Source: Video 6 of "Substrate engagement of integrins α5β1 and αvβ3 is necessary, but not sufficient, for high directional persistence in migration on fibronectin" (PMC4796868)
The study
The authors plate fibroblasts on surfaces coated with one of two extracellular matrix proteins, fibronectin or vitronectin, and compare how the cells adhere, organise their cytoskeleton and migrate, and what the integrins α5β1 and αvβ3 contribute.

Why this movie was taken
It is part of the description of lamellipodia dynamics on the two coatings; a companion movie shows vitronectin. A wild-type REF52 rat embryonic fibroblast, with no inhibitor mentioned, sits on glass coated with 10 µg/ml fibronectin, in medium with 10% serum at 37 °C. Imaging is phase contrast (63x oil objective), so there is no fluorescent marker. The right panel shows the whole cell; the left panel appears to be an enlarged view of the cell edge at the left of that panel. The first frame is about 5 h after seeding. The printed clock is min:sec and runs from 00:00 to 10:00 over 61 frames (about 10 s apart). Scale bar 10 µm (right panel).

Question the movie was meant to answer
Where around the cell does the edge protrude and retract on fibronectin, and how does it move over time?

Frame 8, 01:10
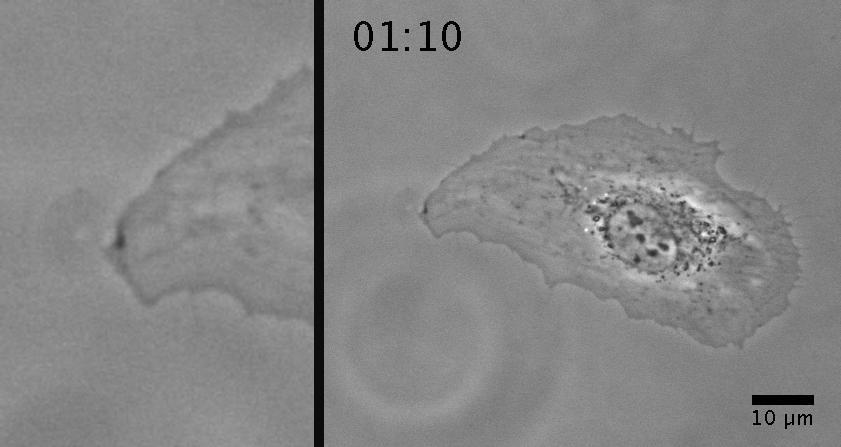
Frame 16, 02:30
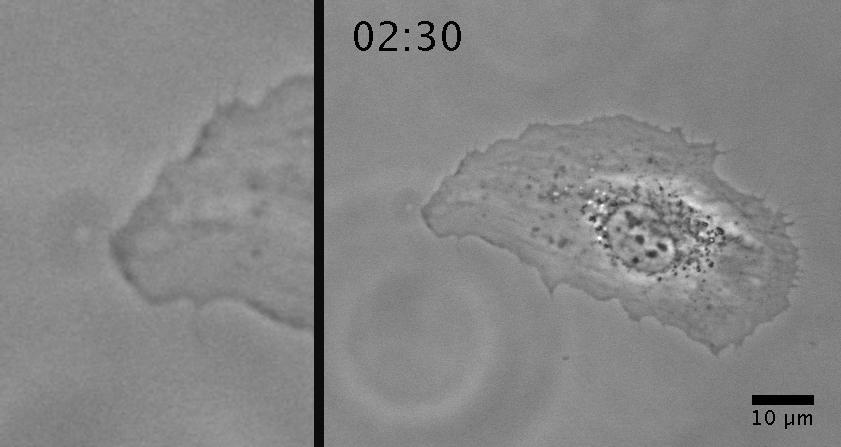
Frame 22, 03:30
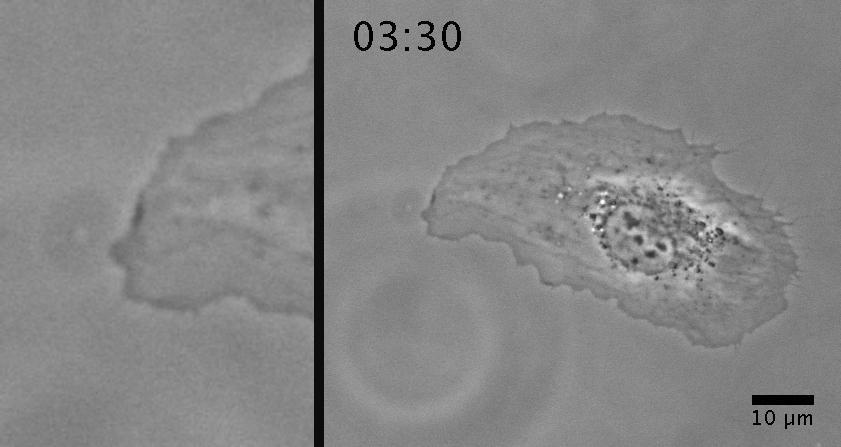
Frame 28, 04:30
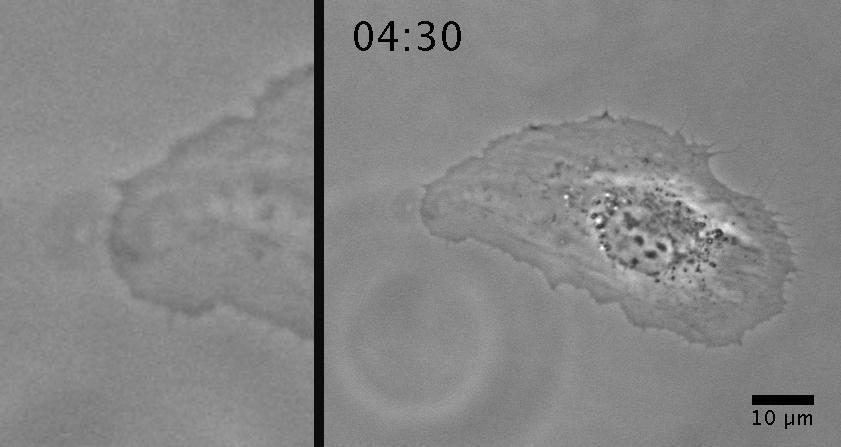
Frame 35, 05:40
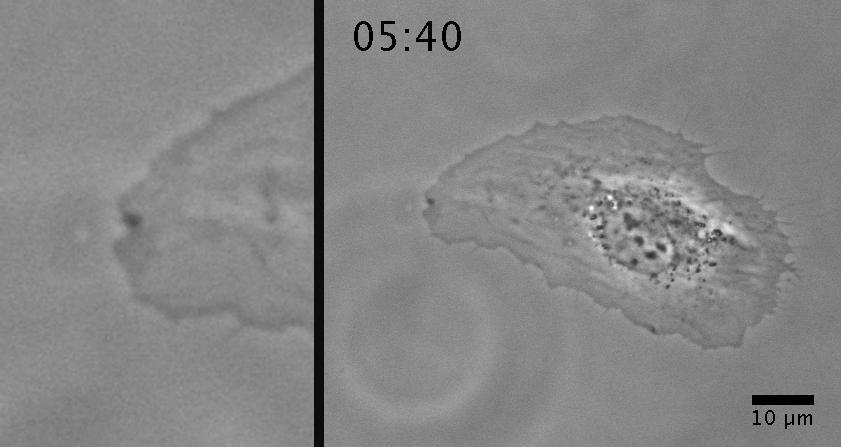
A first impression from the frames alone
Dense ruffles travel sideways along the edge, in opposite directions on different margins. Seen: a dense band on the upper margin shifts several micrometres toward the tip from about 00:20 to 01:10, and another does so from about 07:50 to 08:50. On the lower flank a band slides away from the tip from 07:40 to 08:10. The earlier measurements put these at roughly 7-10 µm/min. Known: lateral protrusion waves occur in spreading and migrating cells and have been linked to actin regulators, adhesion and myosin. Inference: the same direction recurring on one margin about seven minutes apart could mean a fixed guiding bias, such as edge curvature, tension or a polarity gradient, rather than random spread. A fold propagating mechanically, or independent ruffles firing in sequence, could look the same, and only two upper-margin events were followed.

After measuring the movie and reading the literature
Ruffles spread sideways along a fibroblast's edge
In this one crawling fibroblast, all three reported edge folds really did run sideways, at about 8-11 µm/min, but one margin carried them in both directions, so a single fixed guiding direction per margin is not supported and the pattern resembles already described edge waves.

First, what failed. I thought at least two of the three waves split into opposite limbs. A dedicated timing test supports a split in one of three: a backward limb of the second upper wave, seen in edge retraction (p=0.017) but not in darkness (p=0.81). The lower wave's limb round the tip was not significant.

The travel itself holds. I traced the whole perimeter of this one fibroblast in all 61 frames and mapped edge darkness and velocity. The three named folds run 9.5 µm at 9.2 µm/min and 7.4 µm at 8.2 µm/min toward the tip on the upper margin, and 9.3 µm at 10.6 µm/min away from it on the lower flank. In all three, the time of peak darkness advances along the edge more orderly than in random windows (p=0.006-0.009; windows chosen after the fact). Retraction timing is weaker: borderline in two, absent in the second upper wave. Dark points coincide with local retraction, 87% against 41% overall, with net protrusion again from 20 s. Drift is about one pixel.

The suggested fixed direction per margin is not supported. The front third of the upper margin runs away from the tip while the stretch behind mostly runs toward it, and part of the rear stretch reverses velocity direction between movie halves. Speaking for a local bias, the rear-upper sector is tipward in five of six epochs, and a weaker asymmetry survives masking of the named waves. A bias over short stretches therefore stays open.

One vitronectin cell (Video S7) also shows sideways bands, with one clear two-way pair and one weaker pair, and no sector with a constant direction. One cell per coating allows no comparison of coatings.

The best explanation is the known class of lateral lamellipodial waves. One paper whose passages I opened summarises circumferential waves in spreading cells and a 'V-state' of random bulges that split and travel along the leading edge in different directions. The molecular cause is untested here, since there is no marker, and ruffles firing in sequence remain possible at 10 s sampling.

The source paper does not report sideways travel: its text covers location, cycle frequency and centripetal ruffles, and Fig. 4G uses one line across the edge per coating. What is left as new is only this example. A tip that repeatedly launches waves is a lead (upper-front velocity 6 of 6 epochs), but rearward-moving folds would look the same.

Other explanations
1. One fixed guiding direction per margin (the reader's inference), about 0.1. Against: the front third of the upper margin has the opposite sign to the rear part (away from the tip in 5 of 6 epochs by darkness, 6 of 6 by velocity); rear-upper velocity sign at s=100-160 reverses between movie halves. For: the rear-upper sector is tipward in 5 of 6 epochs by both measures and keeps a weaker tipward asymmetry with the named waves masked (darkness 0.39 to 0.19, velocity 0.18 to 0.15). So a bias of shorter stretches of edge is not excluded.
2. Rearward-moving folds read as sideways motion: not excluded for the slow upper-front tracks (3.4-5.3 µm/min); contradicted by the two upper waves, which run toward the tip. About 0.1 overall.
3. Independent ruffles firing in sequence, about 0.15: frame-to-frame overlap argues against it, but 10 s sampling cannot exclude it, and the block-shift null of a check cannot tell a wave from a broad flash.
4. Drift, focus or tracing artefact: <0.03.

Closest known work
PMC3914813 (passages opened), nearest: states that spreading cells show lateral waves around the circumference (Döbereiner 2006) and that Machacek & Danuser saw random bulges splitting and traveling along the leading edge in different directions ('V-state'), identified with excitable dynamics. Same: sideways travel in different directions, splitting. Differs: it is a model paper; no REF52 FN/VN data. Left as new: only the example in this cell. The originals were not opened.
PMC3305346 (passages opened): Dictyostelium curvature waves from front to back, about 36 µm/min non-adherent, 10.9 adherent relative to the cell; different cell and one-way.
PMC7380942 (passages opened): RhoA/Rac1 activity waves from leading edge to rear along the cell axis, not followed along the edge.
PMC4289068 (abstract only): fibroblast dorsal ruffles as active-medium waves; not at the edge.
PMC3542403: tried, unavailable.

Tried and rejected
Centroid slopes of dark components averaged opposite limbs and underestimated speed; leading-front fits used instead, with fronts chosen by travel direction. The block-shift null gives p<0.004 in each sector's dominant direction but tests against no correlation at all, not against symmetric spread or broad flashes, so it is not used for bias. My first claim that at least two of three events split was tested and narrowed to one of three, by retraction only. High-curvature start sites: the frame-45 wave starts at the tip, but upper wave 2 starts on a nearly straight stretch. VN front speed was not reliable.

